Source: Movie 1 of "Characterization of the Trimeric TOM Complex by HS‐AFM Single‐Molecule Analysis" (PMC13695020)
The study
The authors purify the TOM complex, the protein entry gate of the mitochondrial outer membrane, from budding yeast (Saccharomyces cerevisiae) overexpressing its subunits, including Tom40-Strep-tag II and Tom22-10xHis. They use high-speed atomic force microscopy (HS-AFM) to study how many Tom40 channel units a complex contains and how they are organised.

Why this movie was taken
To follow an individual particle over time under repeated scanning. These are purified molecules in detergent (GDN) buffer on APTES-coated mica at room temperature, not cells. This recording is of the TOM complex alone, without added substrate or antibody. A fine tip taps the surface line by line; there is no fluorescent marker. Colour reports height, from dark (0) to white (10 nm). The cytosolic side is expected to face the tip. Single panel, with a printed clock from 0.0 to 30.5 s; the related figure gives 7.68 frames per second and a 75 x 52 nm scan, so the view appears cropped. Scale bar 10 nm. The object at the upper left edge at the start is not identified.

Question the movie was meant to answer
How do the shape, height and arrangement of a single TOM particle behave over time under repeated scanning?

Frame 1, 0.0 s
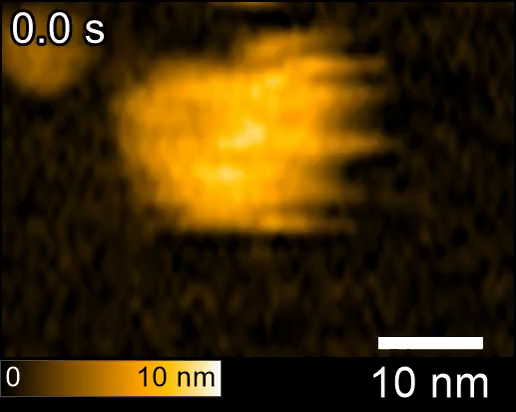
The TOM complex is the gate through which nearly all nuclear-encoded mitochondrial proteins cross the outer membrane. Each Tom40 subunit folds into a β-barrel that forms one channel. Tom22 spans the membrane, helps hold the barrels together and offers a cytosolic docking site for precursors, while small Tom5, Tom6 and Tom7 stabilise the assembly; Tom20 and Tom70 are more loosely attached receptors. Other work describes dimeric cores, as well as trimeric and tetrameric forms, so how many channels one complex holds is a real question. Here a detergent belt replaces the membrane, no precursor is present, and the tip probes whether one particle keeps its shape, height and arrangement.

At the start the particle is adsorbed and intact, standing mostly about 6–8 nm above the mica with a few higher points along its middle. It spans over 20 nm by nearly 20 nm, larger than a bare dimer core, although detergent and tip broadening add width. The higher points could be cytosolic domains, but no pores are resolved, so I cannot count barrels. One side is smooth; the other is drawn into streaks along the scan lines, probably from flexible or weakly held material, or the tip failing to track that edge.

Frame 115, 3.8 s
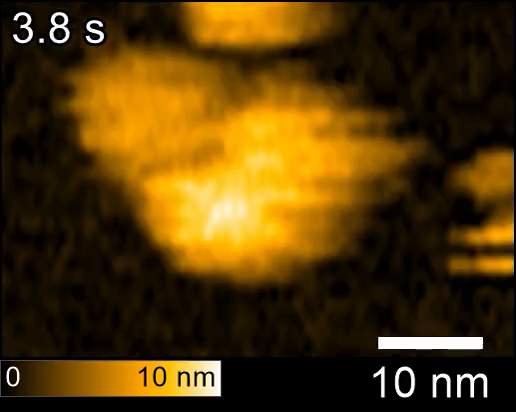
The TOM particle opens from a compact mass into an unequal arrangement, a low section beside a taller one, without falling apart. The low section, roughly 6 nm high, is already distinguishable by 0.7 s. By 3.8 s a shallow groove separates it from a taller section whose highest points reach about 9 nm, and the whole particle spans over 30 nm. The taller section itself carries two high points about 6–7 nm apart at 3.5–3.7 s, so it may be two units. The sections remain joined, so their contacts seem to bend or slide rather than break. In other structural work, Tom22 and lipids bridge neighbouring Tom40 barrels (PMC7522991); such a junction could give way here, where detergent replaces the membrane, but no section can be assigned to a barrel.

The groove follows a brief spike near 10 nm at 3.1 s, with a streak along the scan line, so tip force or a passing molecule may have helped. Small objects come and go nearby, showing that loosely bound material is mobile. One was still separate when the low section appeared, so it did not form that section at first, though later merging is possible.

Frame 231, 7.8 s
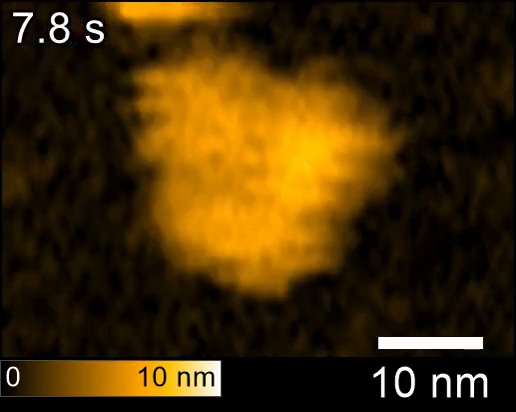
The TOM particle settles from its uneven form into a flatter, three-lobed arrangement. The taller section again carries two separate high points at 4.5 s, which supports reading it as two units. Its highest point stays near 9–10 nm, touching 10 nm at 5.9 s and still about 9 nm at 6.2 s, then falls to about 7 nm within one scan, by 6.3 s. The neighbouring section keeps its height of roughly 6 nm, which argues against a general change in tip force or baseline.

A tilted unit may have lain down on the mica, or a loosely held cytosolic part may have bent or left. A small body about 3.5–4.5 nm high touches the tall section in most scans from 5.3 to 6.2 s, at its side and then below it, and is gone in the very scan where the height drops. Its release could be linked to the fall, though similar small objects come and go without one. Three lobes around a shallow centre are clearest at 6.4–7.1 s, and by 7.8 s they have drawn together into a rounded triangle about 25 nm across. This fits a trimeric layout with pliable contacts, but without resolved pores a lobe cannot be equated with one Tom40 barrel.

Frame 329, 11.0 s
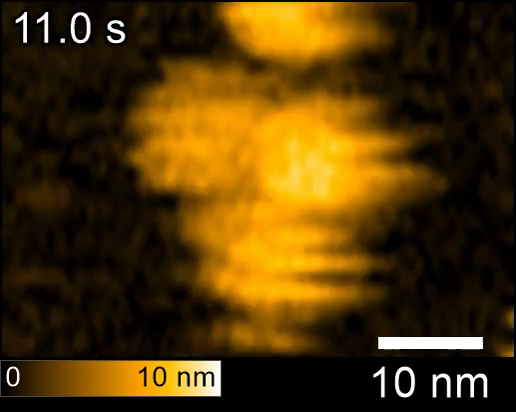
The TOM particle keeps its three-lobed arrangement while the lobes change height independently, so the contacts between them appear flexible but durable. One lobe climbs from about 7 nm to near 10 nm at 8.8 s, with two separate peaks. It is still near 9 nm at 9.3 s, back to about 7–8 nm at 9.4 s, then fluctuates mostly between 8 and 9 nm from 10.0 to 11.0 s, with a peak near 10 nm at 10.8 s. The flattest lobe stays near 6 nm throughout, so a baseline shift cannot explain this. The unit may be rocking on the mica, or a mobile cytosolic part, possibly of Tom22 or a receptor, may be rising and folding back; a molecule briefly landing on top is also possible. This is not the lobe that held the highest point before 6.3 s but its neighbour, so at least two of the three lobes can stand tall.

A neighbouring particle touches the flattest lobe from about 8.1 to 9.2 s and is separate by 9.4 s, so this contact is transient. By 11.0 s two lobes have ragged edges along the scan lines, suggesting loose material or poor tip tracking, not proven dissociation.

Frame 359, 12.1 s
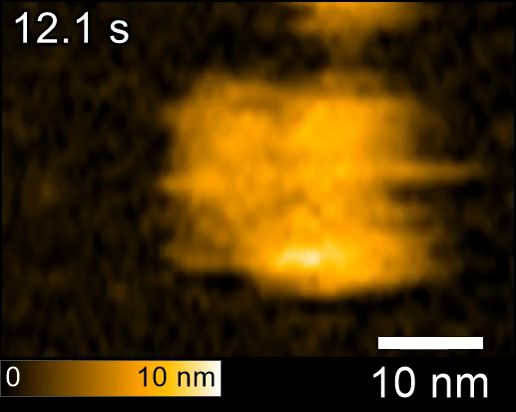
The TOM particle draws its lobes into a compact, four-cornered mass about 25 by 21 nm, and its highest point passes from one lobe to another. The tall lobe jumps to about 10 nm at 11.5 s, is near 9 nm at 11.7–11.8 s, then falls to under 8 nm by 11.9–12.1 s. The lobe beside it also rises to about 9 nm at 11.5 s, sinks to about 7 nm at 11.7 s, then takes over the highest point, near 10 nm at 11.9 s and 9 nm at 12.1 s, while the flattest lobe's body stays near 6 nm. Height is therefore not a fixed label for any subunit, and the two lobes do not simply trade places; units probably rock on the mica, or mobile cytosolic domains lift and fold. The 11.5 s peak trails along the scan line, so tip force may contribute.

The fourth corner is low material, about 3–4 nm high, that appears beside the rising lobe by about 11.5 s and persists. It could be a loosely attached receptor, detergent or a passing molecule, so I would not count it as a fourth barrel. The ragged edges at 11.0 s were not dissociation, since all three lobes remain joined.

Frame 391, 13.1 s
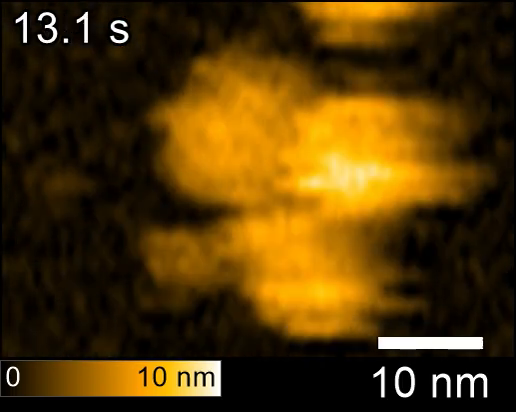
The TOM particle loosens from its compact mass back into three distinct lobes, so the four-cornered form was a temporary packing rather than a new stable arrangement. The lobes are already distinguishable at 12.2 s and stand out most clearly at 13.0 s, when all three are 7–7.5 nm high at most and about 11–12 nm apart. By 13.1 s the lower lobe's far edge has moved out by about 4 nm and notches cut between the lobes, yet a bridge still joins them. That return to the same layout supports durable contacts that bend or slide, although it still does not prove three barrels.

The lower lobe reaches about 9 nm at 12.3 s and nearly 10 nm at 12.7 s, with lower readings between. By 13.1 s it is nearer 7–8 nm and its neighbour holds the peak, near 9 nm, while the flattest lobe stays near 6 nm. Rocking or mobile cytosolic domains remain likely; broken scan lines suggest movement or tip disturbance during scanning.

The low fourth corner is largely gone by 12.6 s, and similar material appears by 13.1 s, fitting a weakly held or passing component.

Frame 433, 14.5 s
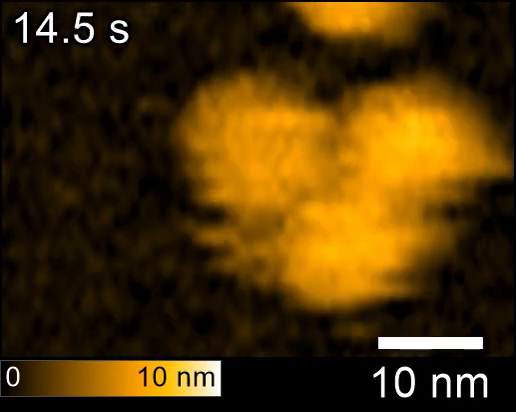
One unit of the TOM particle swings outward and nearly detaches, then the particle re-forms as an open three-lobed arrangement. The tall lobe peaks at or above 10 nm at 13.5 s, starts moving out by 14.0 s, and by 14.1 s is a rounded body whose centre lies about 17 nm from the flattest lobe's, up from about 11 nm at 13.8 s. Only low material, about 3–4 nm high, spans the gap, while the flattest lobe and the neighbouring particle barely shift, so scanner drift cannot explain it.

By 14.5 s the lower lobe has moved several nanometres toward the displaced lobe and meets it, while its junction with the flattest lobe is now thin and ragged. My phrase "durable contacts" was too strong: they can loosen nearly to separation and reform. The lobe moves as a whole, supporting three physical units, though each could be one Tom40 barrel with partners and detergent, or more. All now stand about 6–8 nm high. Tip force may have helped push the unit.

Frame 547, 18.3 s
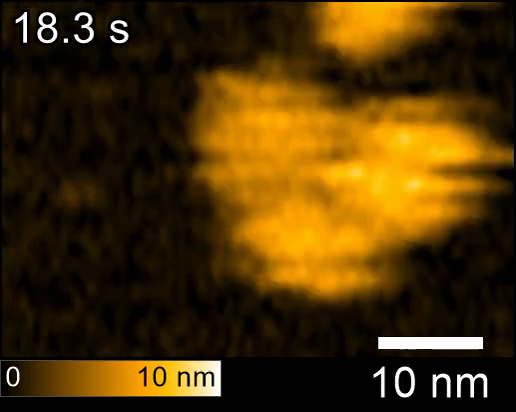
The TOM particle closes its loosened sides in turn, so the near-detachment was reversible and the three units regain contact. The lower lobe comes back against the flattest one first: their centres are only about 9–10 nm apart by 14.8–15.4 s. At 15.2–15.7 s the displaced and lower lobes form a continuous band about 6–8 nm high, with the flattest lobe still a distinct rounded unit. The displaced lobe then pulls in by a few nanometres, its distance from the flattest lobe falling from about 16 nm at 15.2 s to 10–12 nm by 16.3–17.0 s. Meanwhile the lower lobe slides out again, to about 12–13 nm from the flattest one at 16.0–16.6 s, and returns by 17.0–17.5 s. The neighbouring particle shifts much less, so drift alone is unlikely.

Residual contacts probably keep the units close enough to rejoin, with adsorption to mica also limiting escape. At 16.4 s, trailing streaks and a near-10 nm peak on the neighbouring particle as well suggest poor tip tracking, so I would not read that moment's lower-lobe spike as a conformational change. The displaced lobe is about 7 nm high at 17.7 s, then reaches about 8–9 nm at 17.8 and 18.3 s, consistent with renewed rocking or mobile cytosolic parts. No pores are resolved.

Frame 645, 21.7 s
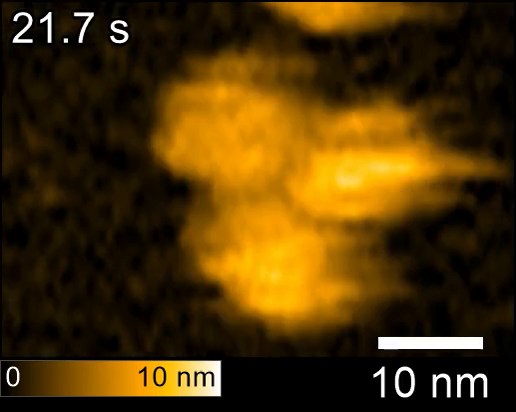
The TOM particle keeps three units while the contacts between them open and close, so its flexibility lies mainly in the junctions. The tall and lower lobes are notched apart at 18.8 s, packed together at 19.4 s, and cleft again by 20.5 s. By 21.7 s the cleft runs nearly to the centre, the flattest and lower lobes share only a narrowed neck, and the three centres lie roughly 11–13 nm apart. All three lobes and the neighbouring particle shift about 3–5 nm the same way over the interval, probably drift, but that cannot create the clefts.

The tall lobe reaches about 10 nm at 20.0–20.3 and 21.1 s, and the lower lobe about 9 nm at 20.5 s, while the flattest stays near 6–7 nm. This fits separate rocking or mobile cytosolic domains, though streaks at 20.0 and 21.7 s implicate tip disturbance too. The recurring layout strengthens the trimer reading, but no pore is resolved.

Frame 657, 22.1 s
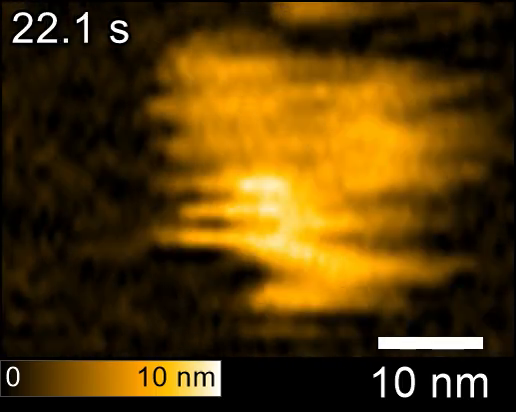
The TOM particle becomes abruptly more mobile, with its lower lobe apparently shifting faster than one scan can capture. By 21.8 s the deep cleft has filled and a peak at or above 10 nm stands where the lower and tall lobes meet. An isolated strip lies where the lower lobe's far end had been, so the lobe may have jumped during the scan, though a loose fragment or tip disturbance could also explain it. At 21.9 s all three lobes are distinct again, with the lower one compact and near 9 nm, so that peak was not a lasting rearrangement.

By 22.1 s the lower lobe is sheared into offset lines, while the other two blur into a plateau about 6–7 nm high. Even the flattest lobe's edge is ragged, suggesting its hold on the mica or its partners has loosened too. Weak junctions probably let units slide, with the tip likely helping. The lost boundaries need not mean fusion, since movement during scanning can smear them.

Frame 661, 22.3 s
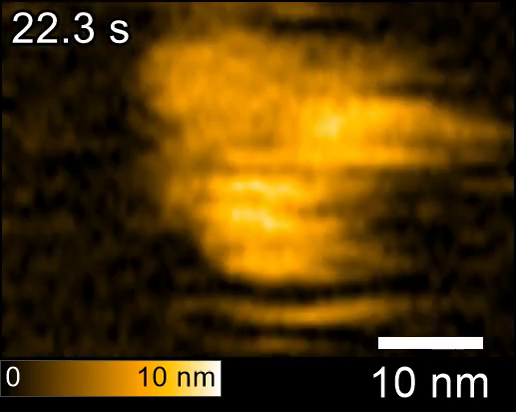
The TOM particle recovers three distinct units within about one scan, so the blurred plateau at 22.1 s was motion or poor tracking rather than fusion. The lower lobe, sheared into offset lines before, is a compact body again, with peaks near 9 nm. All three units have moved about 2–3 nm the same way as their neighbour leaves the view, probably drift of the whole field, so the particle keeps its layout, with centres about 11–13 nm apart. The flattest lobe is rounded and smooth-edged at about 6–7 nm, which weakens my suggestion that its own hold had loosened.

The tall lobe is still unsettled: it reaches about 8–9 nm, trails outward along the scan lines and ends abruptly at one line, so it probably shifted, or the tip lost it, mid-scan. A cleft again divides it from the lower lobe on their outer side, while both keep contact with the flattest one. Weak junctions and adsorption to mica could together allow such rapid recovery.

A detached strip, about 4–5 nm high, curves beyond the lower lobe. It may be a loose fragment, but its faint parallel bands make a feedback artefact plausible.

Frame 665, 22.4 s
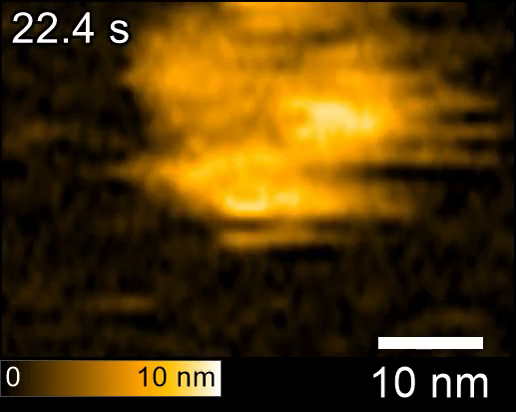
The TOM particle stays in its three-unit layout while the lower lobe tightens slightly against its partners. The lobe's centre moves by about 4 nm, but the other two shift the same way by about 1–2 nm, so its real inward step is only about 2 nm. Since 21.9 s all three lobes have moved together by roughly 5–6 nm as the neighbouring particle left the view, which points to drift of the field rather than a rearrangement. The centres are now about 10–12 nm apart, within the spacing seen before, and the inner part of the cleft to the tall lobe has filled.

The lower lobe ends abruptly along one scan line, with a strip about 5 nm high just beyond it. It probably moved again, or the tip lost it, partway through the scan, so its flattened shape need not be a real conformation. The tall lobe has become compact again, near 9 nm, although streaks still trail from it.

The earlier detached strip has vanished, which favours an artefact or weakly held material over a firmly adsorbed fragment. Residual contacts probably keep the lobe close, perhaps with a push from the tip.

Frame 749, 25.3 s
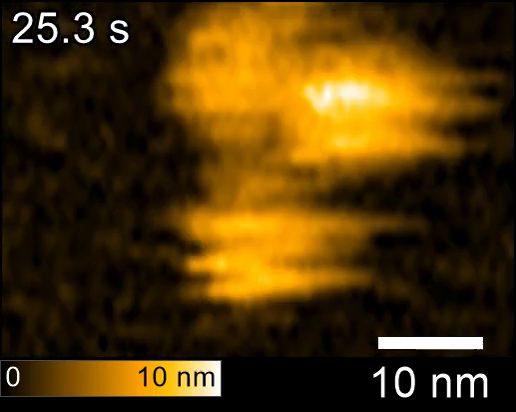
The TOM particle releases its lower lobe outward while the other two stay paired, so a second unit now nearly detaches, after the tall lobe did so near 14 s. The three lobes stay packed from 22.9 to 24.7 s with little net change in layout. Most of the lower lobe's outward move, about 5 nm, then comes by 25.3 s. Its centre ends roughly 16–18 nm from its partners, up from about 10–12 nm at 22.4 s, and only material about 3–5 nm high bridges the gap. The paired lobes remain about 12–13 nm apart, so drift cannot explain this.

The lower lobe keeps its bulk but is broken into offset bands, so it is probably still moving during the scan, perhaps pushed by the tip. The bridge may be detergent or a flexible protein link. A pair plus a mobile third unit would fit a dimer–trimer equilibrium proposed in other work, but the unit that loosens differs between episodes and no pores are resolved.

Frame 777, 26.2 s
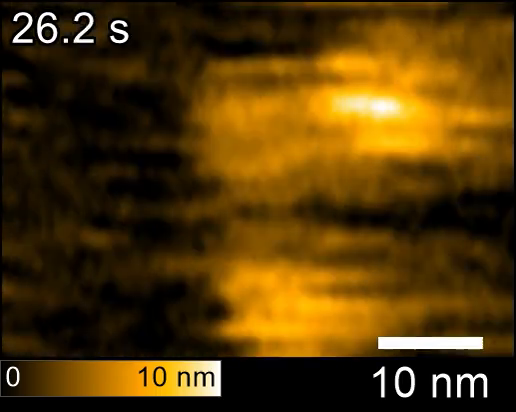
The TOM particle keeps its lower unit away from the other two for nearly a second, so this loosened state lasts beyond a single scan but has not yet become a proven dissociation. By 25.5 s the unit regains a smooth, elongated outline about 6–7 nm high, suggesting that it stays folded and that its broken bands reflected movement or poor tracking. It then moves steadily farther out: its near edge retreats by about 4–6 nm between 25.5 and 26.2 s, and the material left in the gap sinks to about 2–3 nm. That material could be detergent or a flexible tether.

The flattest and lower units shift about 5–6 nm in the same direction, partly drift perhaps, but the tall unit does not follow. The pair therefore seems to pivot while holding a spacing near 11–12 nm, and the tall-to-lower distance grows from about 16 to at least 20 nm, with the lower unit cut off by the view. Streaks across bare mica from 25.7 s show disturbed tracking, so the tip may be driving some motion.

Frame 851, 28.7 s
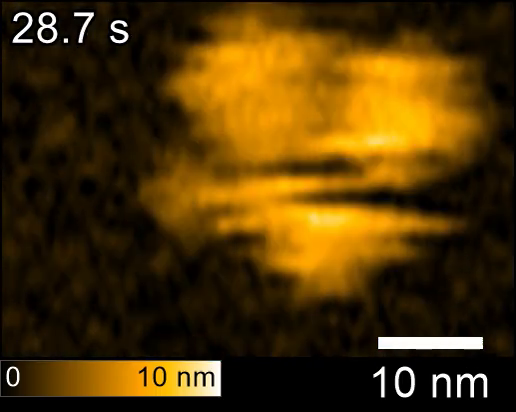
The TOM particle keeps its lower unit apart for about two more seconds, then draws it back, so the long separation looks like a reversible loosened state rather than permanent dissociation. The unit is not held at a fixed distance: it comes back to about 17 nm from both partners at 26.4 s, then moves out to over 20 nm at 27.3–27.5 s, partly beyond the view. The gap is clearest at 27.7 s: the unit stands as an intact, elongated body about 19–20 nm from the flattest unit and 23 nm from the tall one, with only a thin, low strip between. Bare mica is scanned cleanly then, so poor tracking did not create the gap. The other two remain paired about 12–14 nm apart, though notched.

The highest point changes owner: the lower unit is near 10 nm at 27.3–27.5 s, the tall one at 27.9–28.0 s, and the lower one again at or above it at 28.1–28.5 s, perhaps as each rocks or raises a cytosolic part. By 28.7 s the unit has moved in about 5 nm, both distances falling to about 15 nm. A band roughly 5–7 nm high now links it toward the flattest unit, while slits remain beside the tall one. A flexible tether or re-encounter while adsorbed could explain this; streaks leave tip pushing possible.

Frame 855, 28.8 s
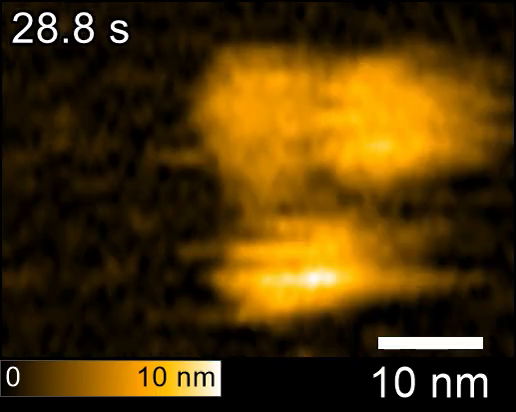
The TOM particle's lower unit slips outward again within about one scan, so its return at 28.7 s was a brief re-approach rather than a stable re-docking. Its centre moves about 4 nm away from the pair and ends roughly 16–17 nm from both partners. Meanwhile the flattest and tall units draw closer, to about 12 nm apart. The tall unit's small peak near 9 nm hardly shifts, so drift cannot account for this.

The band I read as a link is gone, and the low material beside it has largely vanished. It was probably the lower unit smeared while moving, or a weakly held component. A tapering bridge about 4–5 nm high now runs from the flattest unit, consistent with a flexible tether or detergent.

The lower unit peaks at or above 10 nm, perhaps from rocking or a raised cytosolic part, but streaks along those scan lines suggest that the tip contributes.

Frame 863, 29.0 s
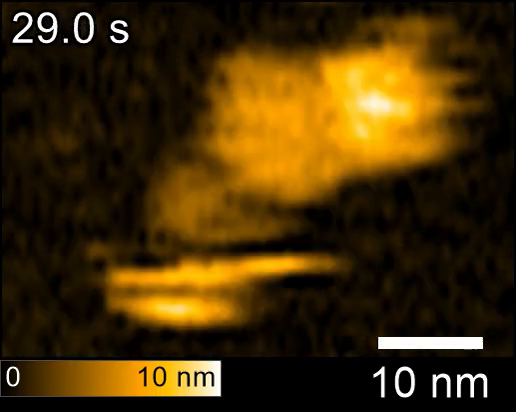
The TOM particle's lower unit lurches farther from the tall unit, jumping about 12 nm sideways within one scan while the other two tighten into a pair. At 28.9 s the unit still lies below the pair, joined by low material; by 29.0 s its centre is roughly 26 nm from the tall unit, the widest spacing between those two so far, and about 18 nm from the flattest one, no farther than in earlier loosened states. The pair's centres are only about 11 nm apart and barely move, so drift cannot explain the jump. The unit has therefore swung around the flattest unit rather than simply receding from both.

The unit appears as two strips running along the scan lines, so the tip probably pushed or dragged it mid-scan, and its true shape is uncertain. Material about 3–4 nm high bulges from the flattest unit's flank at 28.9 s and broadens by 29.0 s. It could be detergent or a flexible protein part, but a thin gap separates it from the mobile unit, weakening my tether reading. The tall unit peaks near 10 nm, consistent with rocking. Re-docking remains possible, so this is not yet proven dissociation.

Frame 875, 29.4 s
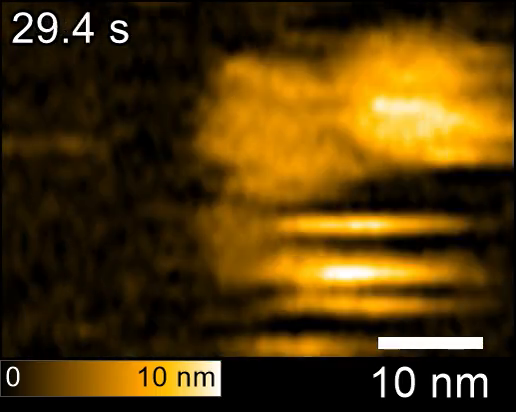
The TOM particle's lower unit swings back beneath the paired units instead of drifting away, so the wide separation at 29.0 s was another excursion, not a completed dissociation. By 29.2 s low material again touches the unit, and at 29.3 s the unit jumps about 12 nm toward the tall unit's side. A strip beside the flattest unit in that same scan could be the mobile unit caught before its jump, or a loose fragment. By 29.4 s its centre lies about 16 nm from both partners, but it is cut into separate strips reaching about 10 nm, so it is probably moving between scan lines, likely with tip pushing.

The low material, about 3–4 nm high, stays beside the flattest unit and shifts several nanometres in the same direction as the mobile unit. This makes the tether reading I had weakened plausible again, though detergent remains possible. The tall unit streaks at 29.3 s, then regains a broad body with a peak near 10 nm, shifted slightly outward, while the flattest unit holds its place.

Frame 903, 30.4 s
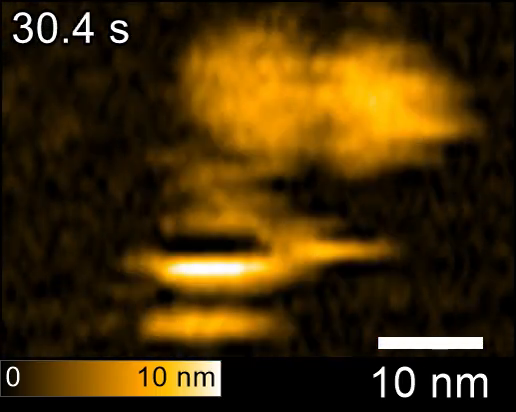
The TOM particle's lower unit re-forms as a compact body, then makes another sideways excursion, so near the end of the recording it is still loosened but has not escaped. It is rounded, with a peak near 10 nm, at 29.6 s and smeared into bands at 29.7 s. By 29.8 and 30.1 s it is an intact body about 7–9 nm high, so the earlier strips reflected movement or poor tracking rather than breakup. Its distance from the partners keeps changing, about 16–19 nm at 29.8 s, 15–16 nm at 30.0 s and 19–20 nm at 30.1 s.

By 30.4 s it has shifted about 10 nm sideways, while its partners move only a few nanometres and stay paired about 11–13 nm apart. A streak near its former place may have caught it before the jump. Bright strips with dark shadows suggest that the tip pushed it or lost tracking.

Material about 2–5 nm high repeatedly spans the gap from the flattest unit and leans the same way as the mobile unit, favouring a flexible tether, though detergent or adsorption could also limit escape. The pattern fits a pair plus a weakly held third unit; without resolved pores, three Tom40 channels remain an inference.

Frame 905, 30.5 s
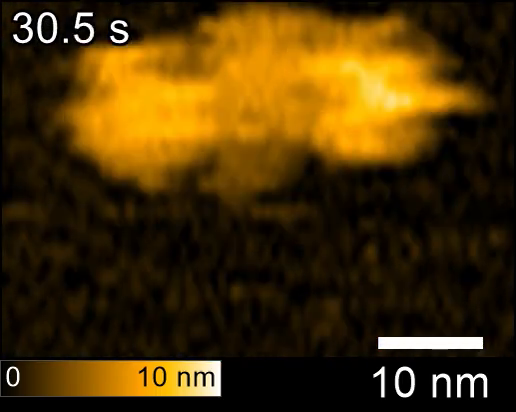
The TOM particle's mobile unit swings around and rejoins its partners on a new side, turning the loose triangle into a shallow three-unit arc. Within about one scan the smeared unit vanishes from its former place, and a lobe about 7 nm high appears against the flattest unit, opposite the tall one. The flattest unit now sits in the middle, about 11–12 nm from each neighbour, while the outer two are about 22 nm apart. The pair barely moves, so drift cannot explain this.

The simplest reading is one unit moving about 17–18 nm, probably with tip pushing; a neighbouring particle arriving as the unit left is possible but less economical. Contact on a different side suggests a flexible or non-specific junction, perhaps through detergent. Low material about 3 nm high stays on the flattest unit's old flank instead of following the unit, which weakens my tether reading. The recording ends here, so whether this contact lasts is unknown, and three Tom40 channels remain an inference.

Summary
The TOM complex imports proteins through Tom40 β-barrels, which Tom22 and the small Toms help hold together. Here detergent replaces the membrane and no precursor is present, so the particle shows only its own flexibility plus any effect of the tip. It starts compact, mostly 6–8 nm high (0.0 s), opens into a low and a taller section (3.8 s), and shows three clear lobes at 6.4–7.1 s, after its highest point drops from about 9 to 7 nm within one scan (6.3 s). These lobes pack into a four-cornered mass (12.1 s) and separate again (13.0 s). The tall lobe swings out at 14.1 s, touches the lower lobe by 14.5 s and is back beside the flattest one by about 16 s. After an unsettled spell, with sheared or smeared lobes at 22.1 s, three units are distinct again at 22.3 s in the same layout, although the whole field drifts by 5–6 nm. From 25.3 s the lower unit loosens from the other two, re-approaches briefly at 28.7 s, and makes wide excursions around 29.0–30.4 s. At 30.5 s a unit, probably the same one, contacts the flattest unit on a new side, forming an arc. Probably, folded units are joined by weak junctions.

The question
The movie answers partly. Shape and arrangement change repeatedly: compact (0.0 s), three-lobed (13.0, 22.3 s; centres about 11–13 nm apart), a pair plus a loosened unit (25.3–30.4 s; 15–26 nm from its partners), and an arc (30.5 s). Height is less variable: lobe bodies stay about 6–8 nm, while two lobes have transient peaks near 10 nm and the flattest remains near 6–7 nm. Independent movement at 14.1 and 27.7 s supports three physical units, and separations are usually reversible within the recording. A pair with a weakly held third unit fits the dimer–trimer interconversion proposed for yeast TOM (reviewed in PMC9052162). The movie does not resolve pores, so it cannot show that each unit is one Tom40 channel. One particle, with streaks implicating the tip, also cannot separate spontaneous motion from pushing.

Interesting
1. The units differ in height behaviour: the flattest stays steady while the other two both reach 10 nm, sometimes in the same scan and sometimes in turn. It may lack a mobile cytosolic domain, or sit differently on the mica. The pattern is fairly certain, its cause is not. Labelling Tom22 or Tom20, or imaging complexes lacking receptors, would test this.

2. Different units loosen (tall at 14.1 s, lower from 25.3 s), and contact may form on a new side (30.5 s). Junctions may be interchangeable, or held non-specifically by detergent. Confidence is moderate for loosening and low for new-side docking, since a neighbour could have arrived. Varying tip force and scan rate, crosslinking, Tom22 or Tom6 mutants, and lipid nanodiscs would help.

3. Low material, 2–5 nm high, recurs between units and stays beside the flattest one at 30.5 s. It could be detergent, lipid or flexible protein; its role as a tether is doubtful. Mild proteolysis, antibodies, or another detergent could distinguish these.

